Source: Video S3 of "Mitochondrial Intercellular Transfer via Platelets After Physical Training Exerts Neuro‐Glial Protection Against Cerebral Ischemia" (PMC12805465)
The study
The authors use mouse models of brain ischemia, and rat primary brain cells in culture, to ask whether treadmill exercise and mitochondria from muscle or platelets affect neurons and glia.

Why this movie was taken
It is one of three time-lapse recordings of cultured cells mixed with mitochondria extracted from skeletal muscle. The file has no descriptive caption; from the order in the text it is probably the neuron recording (primary cortical neurons from embryonic day 17 Wistar rats), but it could be the oligodendrocyte precursor one. The cells' own mitochondria were labelled with a MitoTracker seen in the TRITC channel (red/orange); the added muscle mitochondria were labelled with a green MitoTracker (FITC channel). The fluorescence appears overlaid on a transmitted-light (phase contrast) view, in a single panel with black margins. No ischemia-like treatment is stated for this recording. Methods give a 20x lens and one image every 30 min for 300 min, but the file holds more distinct frames than that, so the timing is uncertain. No clock or scale bar is visible in the frames supplied.

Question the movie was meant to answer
Where are the added mitochondria relative to the cultured cells over time, and does this change?

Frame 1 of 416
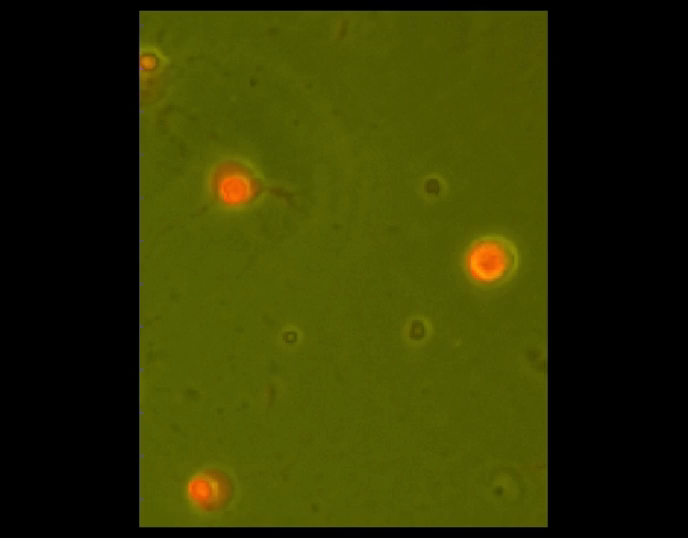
The system is a sparse culture of rat brain cells sharing their medium with mitochondria taken from skeletal muscle. They may be embryonic cortical neurons or oligodendrocyte precursors; another recording from the same paper shows cell clusters joined by thick neurite bundles, clearly more neuronal than this field, so I leave the identity open. In other cell types, isolated mitochondria enter by a macropinocytosis-like route after simple co-incubation (PMC4190914, PMC4868981); the experiment asks whether muscle mitochondria approach, stick to or enter these cells.

At the start, four cells carry the TRITC MitoTracker in their own mitochondria. Such dyes generally load according to membrane potential, so these mitochondria were probably polarised when stained. The cells are rounded, and in at least two the signal is concentrated on one side of the soma, probably where mitochondria crowd beside the nucleus. In another it fills most of the cell, with a dimmer centre. One cell has a short, dark, forked process and a fainter one opposite; a lopsided cell has a very faint branched process. These two have probably begun to attach and polarise. Small unlabelled round bodies are probably dead cells or debris.

No donor mitochondria can yet be placed: the FITC tint is diffuse, and one faint speck in the cell-free space is no stronger in FITC than in TRITC, as refractile debris would be. Rims around the cells may be phase halos, so they do not show attachment.

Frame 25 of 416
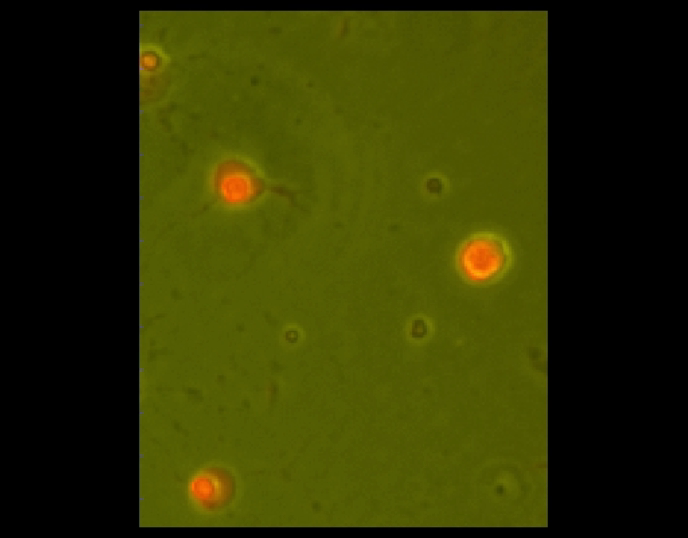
The strongly labelled, rounded cell without processes shifts as a whole by roughly a fifth of its diameter, mostly late in the interval, while the debris and the other labelled cells keep their relative positions. Its TRITC mitochondria and outline travel together, so this is cell displacement, not transport of mitochondria inside the soma. With no visible leading process, the cell is probably weakly adherent and rocking or rolling; weak motility or a push from medium flow is also possible. Its dimmer centre is now more clearly ringed by mitochondrial signal, as expected if they surround a nucleus that excludes them, though rotation or focus could reveal the same pattern.

The cell with the dark process stays anchored and does not visibly extend it. No distinct FITC cluster has appeared on or near any cell, so no donor contact is visible yet.

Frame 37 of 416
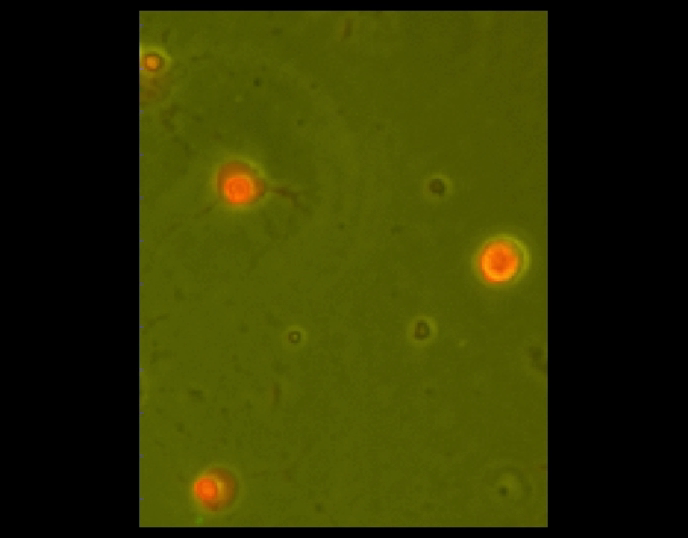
A likely donor mitochondrial cluster now lies close to a host cell: a compact FITC-positive speck, absent earlier, has appeared just outside the rounded cell whose TRITC mitochondria are crowded to one side. It probably settled or drifted in from the medium, or came into focus. A clear gap separates it from the soma, so this is proximity, with no evidence of binding or uptake. Unlike the refractile speck beside the debris, it is much stronger in FITC than in TRITC, as donor material should be.

The process-free cell reverses: it moves back toward the field edge by about a third of its diameter, past its starting place, after allowing for a small drift shared by the whole field. It stays round, and its mitochondrial shell remains brightest on much the same side, which weakly favours sliding over a large roll. A back-and-forth path fits a poorly adherent cell pushed by changing local flow better than directed crawling, though crawling is not excluded. The cell with the dark process stays anchored.

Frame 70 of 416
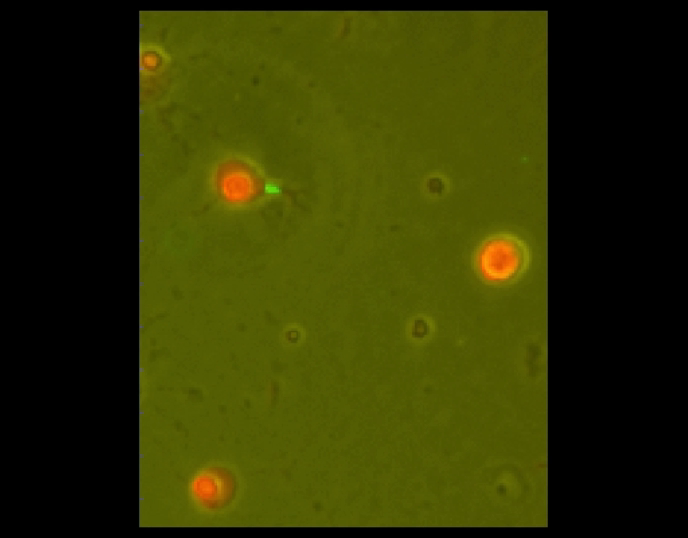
A donor mitochondrial cluster has now reached a host cell: a bright FITC signal lies where the cell's dark process leaves the soma, elongated roughly along that process. It is absent in one recorded image and present in the next, so it probably landed from the medium as a clump and touched the membrane or adjacent substrate. Its approach was not captured. Gradual transport along the process looks less likely, as no FITC signal is seen further out beforehand. More donor material is afloat in the same image: a compact FITC speck near the field edge and a faint, out-of-focus FITC ring near the anchored cell, which fits clumps drifting above the culture. The cluster overlaps the process in projection, so it could lie on, under or inside it; uptake is not shown.

The donor speck beside the lopsided cell has disappeared without visibly entering the soma, so it was probably loosely settled and drifted away or out of focus. The process-free cell has nearly stopped moving, which fits intermittent displacement better than steady crawling. The anchored cell's second, opposite process persists, consistent with a cell taking hold, whether neuron or precursor.

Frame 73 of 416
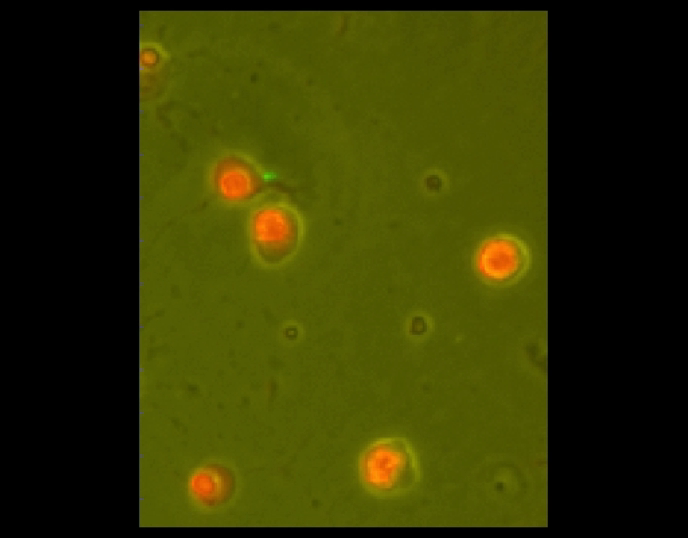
Unattached host cells are being carried through the medium: between one recorded image and the next, two large, TRITC-labelled cells appear in previously empty areas, several cell diameters from any visible neighbour except the anchored cell. None of the earlier cells is lost or shrinks, so division is not the source, and drifting in explains the arrivals better than crawling, although the arrivals and the time between images are unknown. Both keep their mitochondria off-centre, leaving a clear, mitochondria-poor bulge, perhaps a bleb or swollen cytoplasm from poor health, though an eccentric nucleus is possible. Neither visibly carries donor FITC signal.

One newcomer lies beside the anchored cell's process, and the donor cluster there has shifted about a quarter of a soma diameter to the side away from it, beyond the small drift of the whole field. The cluster now covers about half its former area and is dimmer, having lost material, turned or left focus. The process base is visible beside it, so the cluster was probably loosely held on the outside, and flow or a nudge from the newcomer displaced it. This weakens the case for uptake.

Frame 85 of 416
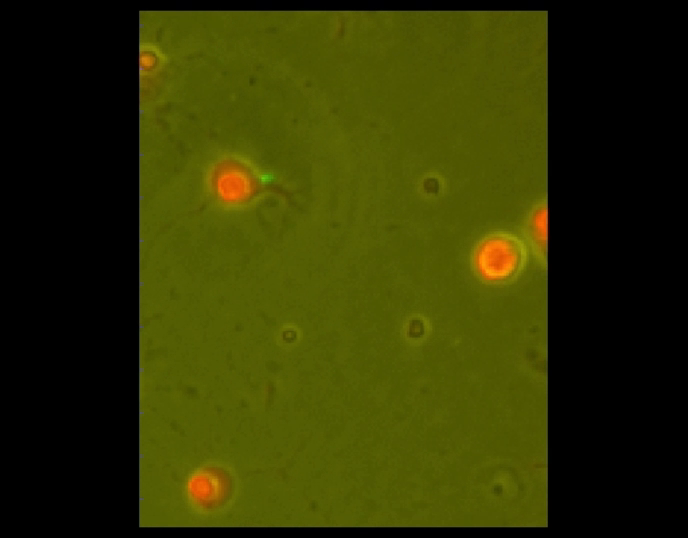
The two newcomer cells never took hold: both have gone without leaving ghosts, fragments or a patch of TRITC signal. Loss by drifting away or being lifted off by flow therefore fits better than lysis, though their departure was not captured. This corrects my suggestion that they had settled. Another TRITC-labelled cell has appeared at the field edge near the process-free cell, probably also carried in; whether it is one of the departed pair cannot be told.

The anchored cell held its position, and its forked process is intact now that the neighbour no longer covers it, consistent with real substrate adhesion. The donor mitochondrial cluster also remained beside the process base, moving only with the slight drift of the whole field. It therefore survived whatever removed the neighbour, so it is probably held more firmly than I suggested, by the membrane or adjacent substrate. It remains compact and outside the soma, with no FITC signal spreading inward, so there is association but no visible uptake.

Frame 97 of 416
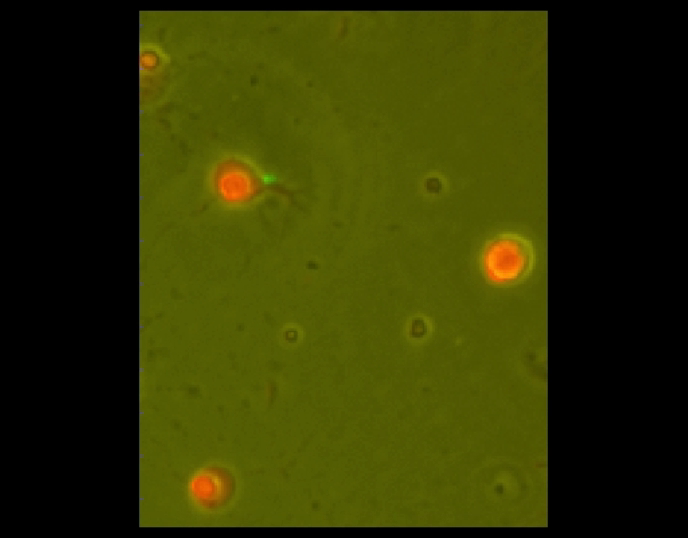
The loosely held host cells are still being displaced, while the cell with processes keeps its place. The neighbour at the field edge leaves view without visible fragments, and the process-free cell shifts about a sixth of its diameter toward that edge, beyond the small drift of the whole field. It remains round, and its mitochondrial signal is still strongest on the side facing away from the edge, so passive sliding, perhaps in a common flow, is more likely than crawling, though weak motility is possible.

The donor mitochondrial cluster moves with the anchored cell and stays compact beside the process base. Its continued association supports attachment to the membrane or adjacent substrate, but no FITC signal spreads into the soma, so uptake remains undemonstrated.

All this appears in one step after an unchanged stretch, because each recorded image is held for twelve movie frames. The process-free cell has therefore alternated between image steps of a third of its diameter and steps with almost no movement, as expected of a cell that slips when disturbed and rests between.

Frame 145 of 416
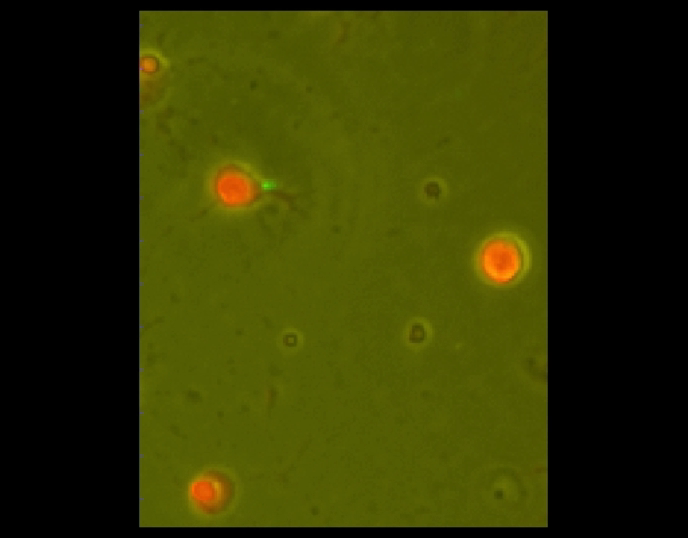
The anchored cell's own mitochondria now appear spread through more of its soma. The TRITC signal began as a compact, ringed mass with a dim cytoplasmic crescent beside it; step by step it becomes broader and more even, its bright area growing by about a tenth and leaving only a thin crescent. Motor-driven redistribution, flattening of the soma or a slight turn could produce this. The process-free cell also loses its clear mitochondrial ring, but nearby debris stays equally sharp, so a shared focus change is unlikely and that cell has probably turned on its own.

The donor mitochondrial cluster stays beside the process base as the whole field drifts, perhaps slightly closer to the process. It remains compact, with no FITC signal entering the soma even as the host mitochondria fill it. That persistence strengthens the case for adhesion, but still not for uptake.

The process-free cell slips back from the field edge by roughly a tenth of its diameter after allowing for drift. The reversal fits a loosely held, rocking cell better than directed crawling, while the lopsided cell stays put with its mitochondria still on one side.

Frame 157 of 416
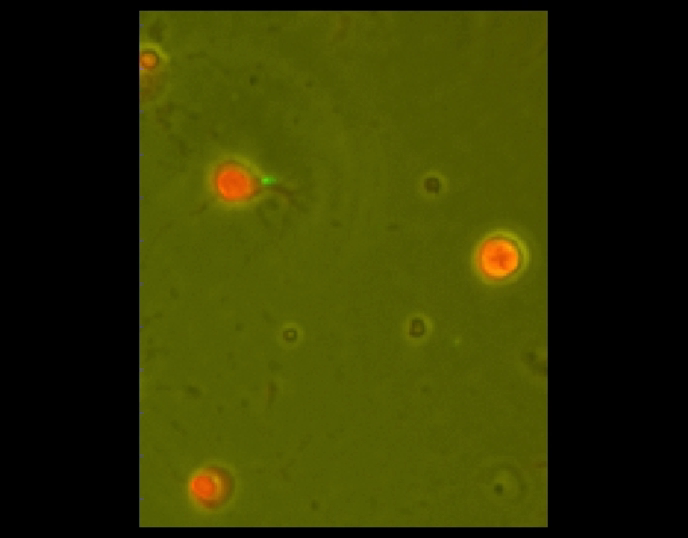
The process-free cell now shows its mitochondria arranged around a dim centre again, which suggests that it has turned in place or that organelles have shifted inside it. After a pause, its TRITC signal changes in one step from a tilted oval, brightest along one border, to a rounder mass. Bright signal now surrounds an irregular dim centre, probably the nucleus, and extends to the opposite side. The soma shows almost no displacement beyond the small drift of the whole field. Unlabelled debris does not sharpen in this step, so focus probably explains little of it. The ring's return suggests that its earlier loss reflected orientation more than lasting mitochondrial reorganisation.

The anchored cell keeps its processes and broad mitochondrial signal. The donor cluster stays beside the process base, looking slightly smaller and slimmer, but no FITC signal appears in the soma, so this gives no sign that material is entering. The lopsided cell's mitochondria remain on one side.

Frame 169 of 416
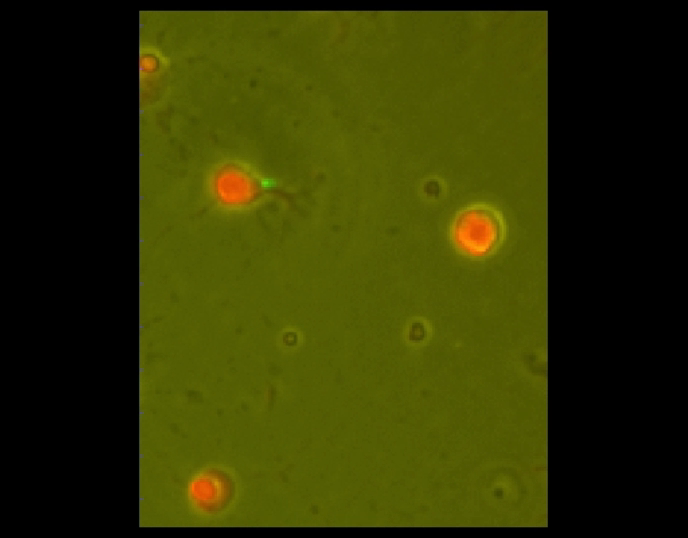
The process-free cell makes its largest displacement so far, moving nearly one diameter away from the field edge and toward a debris body, in one step after an unchanged stretch. It stays round, with no visible leading process, and its mitochondria now surround a more compact dim centre, probably the nucleus, and are brightest along the lower border. Rolling or turning of a weakly attached cell fits this combination well. The nearby debris follows only the small drift of the whole field, so any flow must have moved the cell while leaving firmly stuck bodies behind; active movement between recorded images remains possible.

A small dark body now lies just beyond the anchored cell's forked process. A gap separates the two and the process itself reaches no further than before, so this is probably drifting debris rather than neurite growth. The donor cluster keeps its place at the process base, and no FITC signal appears in the soma.

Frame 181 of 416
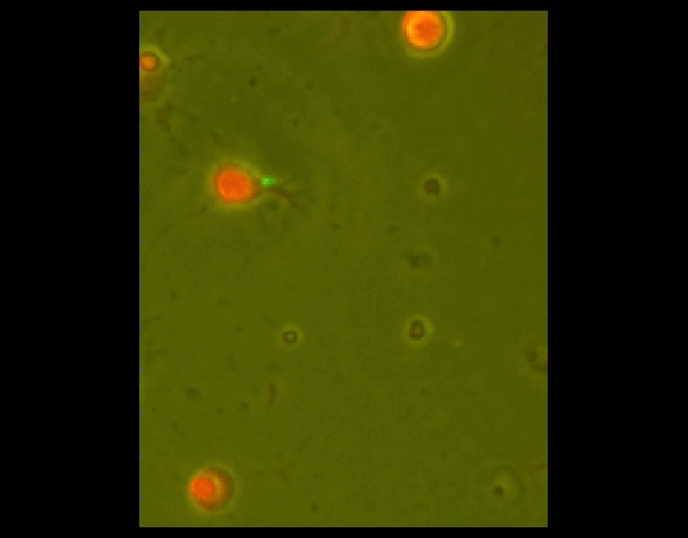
The process-free cell has probably lost its hold on the substrate altogether. In one step after an unchanged stretch, its place empties, and a round cell of similar size, TRITC brightness and dim centre appears at another field edge, nearly five diameters away. Being lifted or rolled by flow fits best, because the anchored cell, the lopsided cell and the older debris follow only the small drift of the whole field. Identity is not certain: the original could have left and another floated in. The place where it had long rested holds no TRITC-labelled fragments, which argues against lysis, but it does show a very faint, compact FITC speck. Donor material may have been caught under or beside the cell and left behind on the substrate, or it may have settled there just now. A new dark, unlabelled body nearby is probably drifting debris.

The body beyond the anchored cell's process has gone, and the process keeps its length, which confirms that it was loose debris. The donor mitochondrial cluster remains beside the process base, with no FITC signal in the soma, so it is still associated but not demonstrably taken up.

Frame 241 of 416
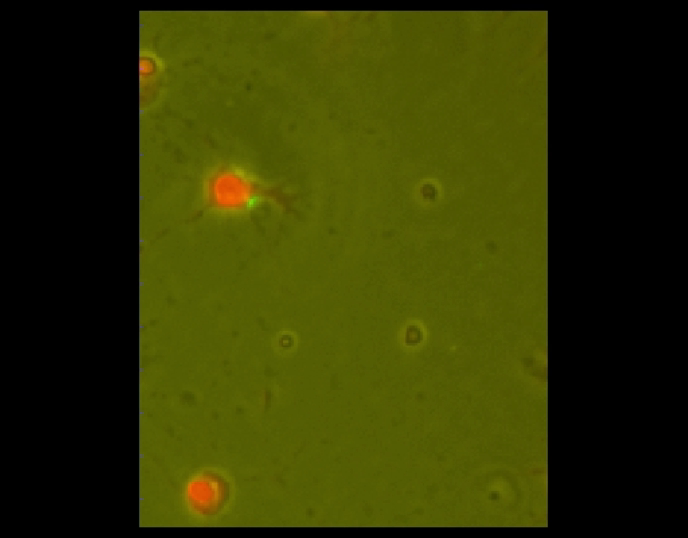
The donor mitochondrial cluster has moved in against the anchored cell's soma, its closest contact so far. It holds its place through the first half of the interval, then crosses in one step to the other side of the process base, into the angle between process and soma. It then edges closer until it abuts the rim of the cell's TRITC mitochondria. The soma barely shifts beyond the field drift, so the cluster itself moved. It probably swung on a loose tether or was pushed by flow, then caught on the membrane; rearward membrane flow could also draw it inward. It stays compact, and contact at the soma edge in projection is still not uptake. This side-switching weakens my idea of firm attachment.

From the same step the cell's main process begins to broaden: its area, steady until then, grows by more than half while its tip advances only slightly. A web is filling in near its base and branches, probably by actin-driven spreading, which would also supply a moving membrane under the cluster.

The detached round cell and the recently arrived dark debris disappear in one step, as loose bodies would. The faint FITC speck at the vacated spot stays, so it is probably stuck to the substrate.

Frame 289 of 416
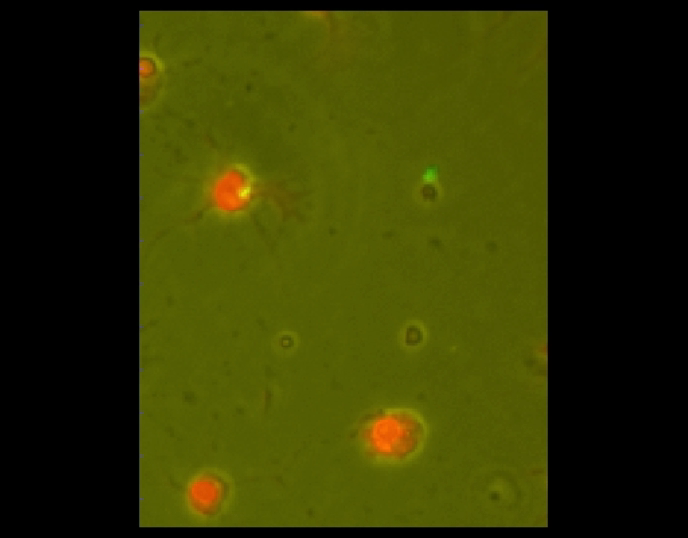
The donor mitochondrial cluster has moved onto the anchored cell's soma, the strongest sign of possible uptake so far. Over several image steps the FITC signal advances from the rim until it lies within the soma outline, overlapping or bordering the TRITC mitochondria, while the soma shifts only slightly. This stepwise inward path fits a cluster held by the membrane and carried by rearward surface flow or drawn into an endocytic cup better than random drift. It remains compact, however, and could sit above or below the cell, so internalisation and fusion with host mitochondria are unproven. Host mitochondria now leave a dim zone beside it, perhaps through displacement or slight soma turning.

The cell is spreading at the same time: its forked process fills in to a broad, fingered web, its area growing by about two-thirds, and the opposite process thickens. Active membrane and actin remodelling therefore accompanies the cluster's inward move, though neither is shown to cause the other.

A second donor cluster appears near this cell, stays briefly, then vanishes. Later, one appears against an unlabelled debris body, possibly the same one, so contact alone need not mean recognition by a living cell. A large TRITC-labelled cell also arrives in one step, probably carried in by the medium.

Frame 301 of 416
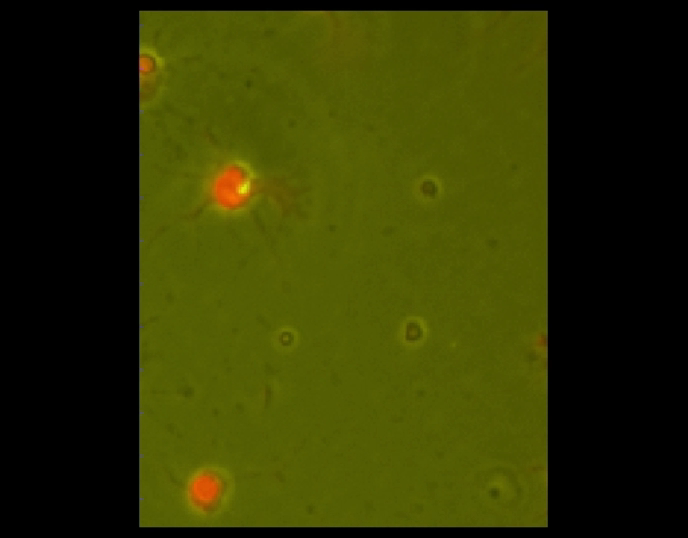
The anchored cell keeps its donor mitochondria while a similar cluster resting on debris is lost, a useful contrast for judging attachment. After an unchanged stretch, one image step removes the FITC cluster from the debris body, which itself stays put, so that contact was probably loose. The cluster on the soma shifts only with the small drift of the whole field and remains compact within the cell outline. Retention by the membrane or inside an endocytic compartment would explain this, though one cluster of each kind proves no selectivity. Its mixed FITC and TRITC signal shows overlap in projection, not fusion with host mitochondria.

The host mitochondria now curve more clearly around the dim zone beside the cluster, probably because of local rearrangement or slight turning.

In the same step, the large newcomer cell disappears without labelled remnants, so it was probably carried off before adhering rather than lysed. The lopsided cell remains in place, its mitochondria now filling nearly the whole soma instead of one side.

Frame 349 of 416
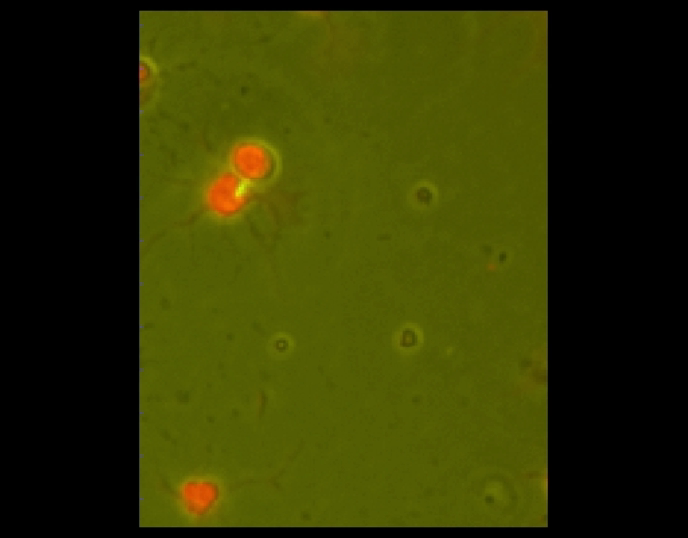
The donor mitochondrial cluster stays with the anchored cell but changes from a compact spot into a short rod along the edge of the host's TRITC mitochondria. The elongation builds over several image steps, which would fit a clump loosening, turning or being drawn out along the membrane. In the last step a round, TRITC-labelled cell arrives against the soma, probably carried in by the medium, and the rod's outer end now lies in the cleft between the two cells. At least part of the cluster may therefore be on the surface, weakening the case for internalisation. Contact with the newcomer does not show transfer between cells.

The anchored cell goes on spreading: before the newcomer arrives, its webbed main process has gained about another fifth in area, and fine branches extend beside it. A TRITC-tinted spot with a dark body rests on the opposite process for one image only, so it is probably debris rather than a mitochondrion travelling there. The lopsided cell changes from a round to a lobed mitochondrial mass, and the branched process it has had from the start becomes clearer, so it too is probably spreading. No FITC cluster is seen on it, so such remodelling does not need one.

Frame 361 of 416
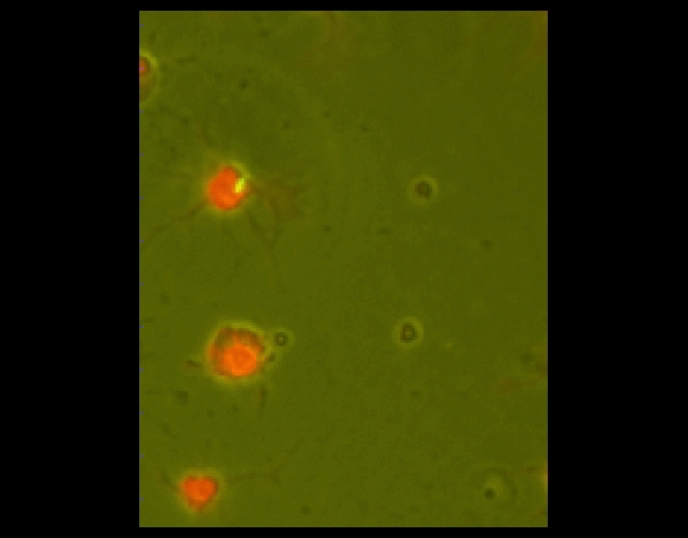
The anchored cell keeps its donor mitochondria after its neighbour leaves, so the cluster probably belongs to this cell and was not a bridge between the two. The round newcomer is gone without labelled remnants, again fitting a cell that never adhered. The FITC cluster stays at the same edge of the host's TRITC mitochondria and is now shorter, lying inside the soma's bright phase rim. Its outer end may have left with the neighbour, or it may have been partly that cell's phase halo, so my reading of a rod extending into the cleft was too firm. Internalisation remains possible, but a cluster lying on top of the cell would look the same.

A larger TRITC-labelled cell now lies beside a small debris body that has stayed in place, probably also carried in. Its mitochondria crowd to one side, leaving a dim, mottled zone, perhaps vacuolated or swollen cytoplasm in a stressed cell. It carries no distinct FITC cluster. The distant adherent cell is little changed.

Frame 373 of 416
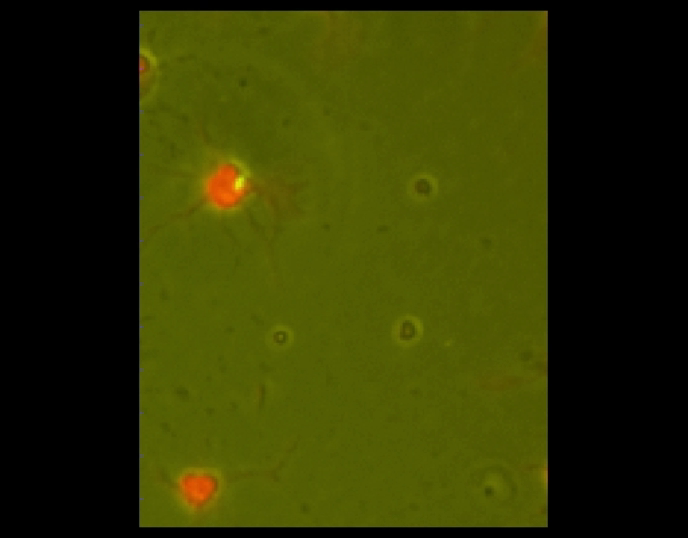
The large newcomer with the dim, mottled zone never took hold: after an unchanged stretch it vanishes in one step, leaving no TRITC-labelled remnants. The small debris body beside it keeps its place, so whatever removed the cell left that body behind. Short dark projections at the cell's rim go too, so they were probably blebs, stubby processes or debris carried on it rather than anchored neurites. Drifting or being lifted off again fits better than lysis, though the departure was not captured.

The anchored cell keeps its branched processes and its donor cluster through this step. The FITC signal remains compact at the edge of the host's TRITC mitochondria, inside the phase rim, moving only with the small field drift. This persistence supports firm retention, but surface binding and an endocytic compartment remain indistinguishable.

Near the field edge, a faint, flat TRITC-tinted structure now appears longer, perhaps a thin process or spreading margin from a cell outside view, though focus could contribute. The distant adherent cell keeps its lobed mitochondria and shows no FITC cluster.

